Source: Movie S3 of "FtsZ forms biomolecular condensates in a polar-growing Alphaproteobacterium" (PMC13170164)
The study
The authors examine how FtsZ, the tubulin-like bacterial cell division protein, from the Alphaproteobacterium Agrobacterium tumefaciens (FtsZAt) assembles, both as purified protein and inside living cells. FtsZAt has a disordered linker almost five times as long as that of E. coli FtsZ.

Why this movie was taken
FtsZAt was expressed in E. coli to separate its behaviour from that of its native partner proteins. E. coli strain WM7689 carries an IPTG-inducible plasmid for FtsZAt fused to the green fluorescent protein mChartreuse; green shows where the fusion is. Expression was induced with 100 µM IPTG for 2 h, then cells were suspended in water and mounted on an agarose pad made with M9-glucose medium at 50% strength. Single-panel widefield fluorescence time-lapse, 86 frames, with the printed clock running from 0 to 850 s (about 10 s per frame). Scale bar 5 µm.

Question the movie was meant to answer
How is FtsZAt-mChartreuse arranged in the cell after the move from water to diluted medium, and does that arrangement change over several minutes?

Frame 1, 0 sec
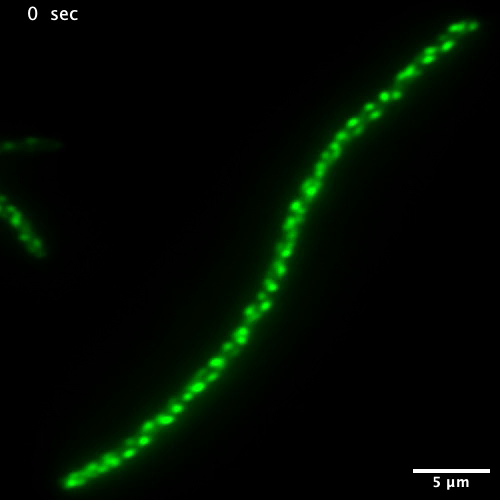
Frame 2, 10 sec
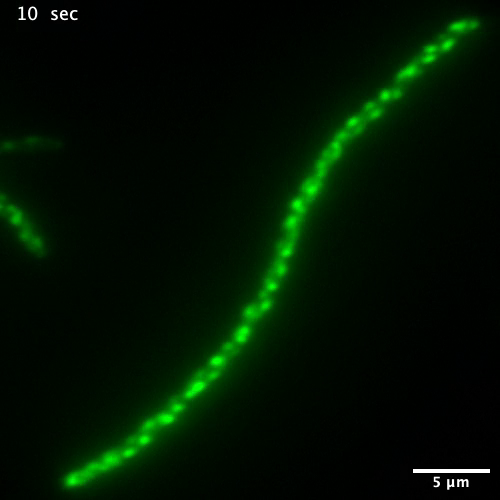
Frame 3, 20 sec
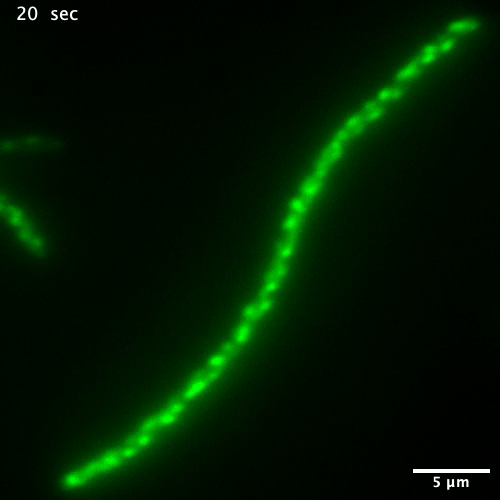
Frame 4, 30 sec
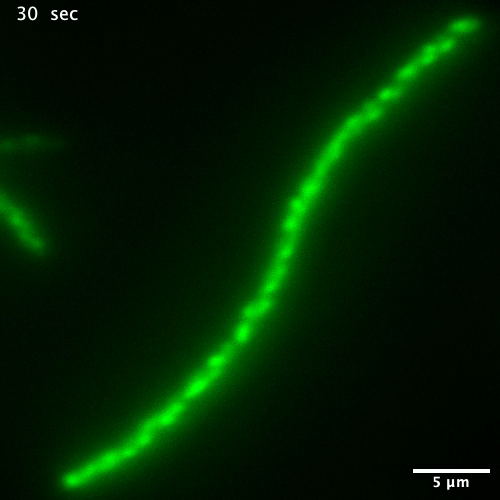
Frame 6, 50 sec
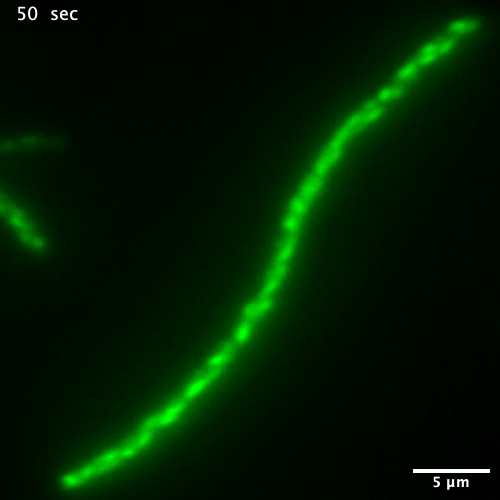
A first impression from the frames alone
FtsZAt changes from discrete foci to linked, slanted strands within about 90 s, without the assemblies moving along the cell. Frames: at 0 s nearly all signal is in separate foci with dark gaps. By 50-90 s the same positions are joined by oblique strands, and the landmarks have not shifted lengthwise. Images at 10-20 s, similarly soft to those at 50-70 s, still show separate spots, so blur alone does not explain the strands. Little diffuse cytoplasmic signal is visible at 0 s. Inference: the strands are mostly built from material already in or beside the foci, by growth, annealing or unfolding in place, and not from a large free pool or by travel and fusion of foci. The foci would then be a quickly reversible stored state of the polymer. Caution: focus is poorest at 30-40 s, which hides the onset, and there is no water control.

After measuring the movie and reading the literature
FtsZ spots spread into linked strands in place
In one long E. coli cell and part of a second, spots of a foreign division protein stretch and join into strands within about 90 s on dilute medium, close to where the spots were, a conversion that the paper already reports.

What cannot be tested here comes first: where strand material comes from, what triggers the change, and whether it reverses. There are no z-stacks, raw intensities or reverse shift, and there is one movie.

The observation itself is real. About 43 separate FtsZAt foci in one long E. coli cell become strands along and slightly across the cell axis within about 90 s. The typical length of structures along the cell rises from 0.275 to 0.498 um, and to 0.77 um by the end; all four quarters change. Focus is poor at 30-40 s, so I blurred the first frame to match each later one: this predicts only 0.302 um at 90 s. Later defocus leaves the strand measure unchanged, and refocused frames still show strands. The visible end of a neighbour also converts beyond blur by 90 s, although its first 50 s follow what blur predicts.

On a water pad, one control cell keeps its foci: its measure is flat over 90 s. Gaps between foci were bridged in 9 of 15 cases at 90 s on medium, against 1 of 8 in water; the water count reaches 3 of 8 later, and a stricter selection gives 4 of 9.

'Without moving' is right for a limited time. In the main cell 30 of 41 focus sites stay brighter than their surroundings at 90 s and 26 of 41 at 120 s (chance range about 15-24); at 170 s it is 21, chance. Median shift is at most 0.13 um to 90 s, but 3 of 11 windows shift by 6-12 px at 90 s.

The interpretation is only partly supported. Local growth or joining fits. 'Not from a large free pool' does not follow: frames appear individually contrast-stretched, and polar foci in A. tumefaciens exchange with a half-life of 5.8 s, so a small pool could suffice if that holds here. Foci mostly lie between nucleoids, so shared confinement could also cause the registration.

The source paper reports the conversion from this very movie, shows it in Fig 4C, supports it with a dilution series and a one-culture shift, shows filaments radiating from condensates in vitro, and proposes sequestration. Purified E. coli FtsZ condensates were already known to interconvert with polymers. What is left is a registration measurement in one cell, over a period the figure skips. I score it low.

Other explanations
(1) Defocus or focal-plane change alone, 0.04. For: worst focus at f4-f5, no z-stack, f1 and f13 may be at different heights; the neighbour's early values follow blur. Against: matched blur fails at f10-f13, later defocus leaves the measure unchanged, change continues to f86.
(2) Strands assemble from cytoplasm near foci while foci dissolve, about 0.4 for the mass route. For: fast FRAP exchange, hidden pool. Not excluded by registration.
(3) Foci and early strands both confined to the same places, such as nucleoid-free regions, about 0.3. For: Fig S5B shows foci mainly between nucleoids and at poles. Against: strands soon run continuously along the cell. No DNA stain in this movie.
(4) Travel and merging of foci, 0.1 for the first 90 s. For: seen in S2 over minutes; 3 of 11 windows shift by 6-12 px at f10. Against: median shift 0.06-0.13 um.
(5) Cell stretching, 0.01: length 41.1-41.5 um.

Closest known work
Nearest: PMC13170164 (source; long passages and figures opened): same movie, conversion and sequestration idea; differs only in lacking registration and blur-matched measurements. PMC9974302 (passages opened): E. coli FtsZ-SlmA-SBS condensates interconvert with GTP polymers, which protrude from condensates; purified, with partners, driven by GTP. PMC5471200 (passages opened): chloroplast FtsZ2 in E. coli makes small dots and short filaments in log phase, long axial filaments in stationary phase; the passages read describe no live shift. PMC9670838 (not opened, search listing only): glutamate and lipid enhance FtsZ-SlmA condensates. Left as new: a registration measurement in one cell.

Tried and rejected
Diffuse/assembled fractions: abandoned, apparent per-frame contrast stretch. Strand handedness: only 3-6 bridged pairs, angles of both signs. Windowed shifts after f10: too poorly matched. Length change: 41.1-41.5 um, follows defocus. Neighbour as evidence for onset: rejected, its f3-f6 values follow blur. Six literature searches found no closer live-cell case than the source.

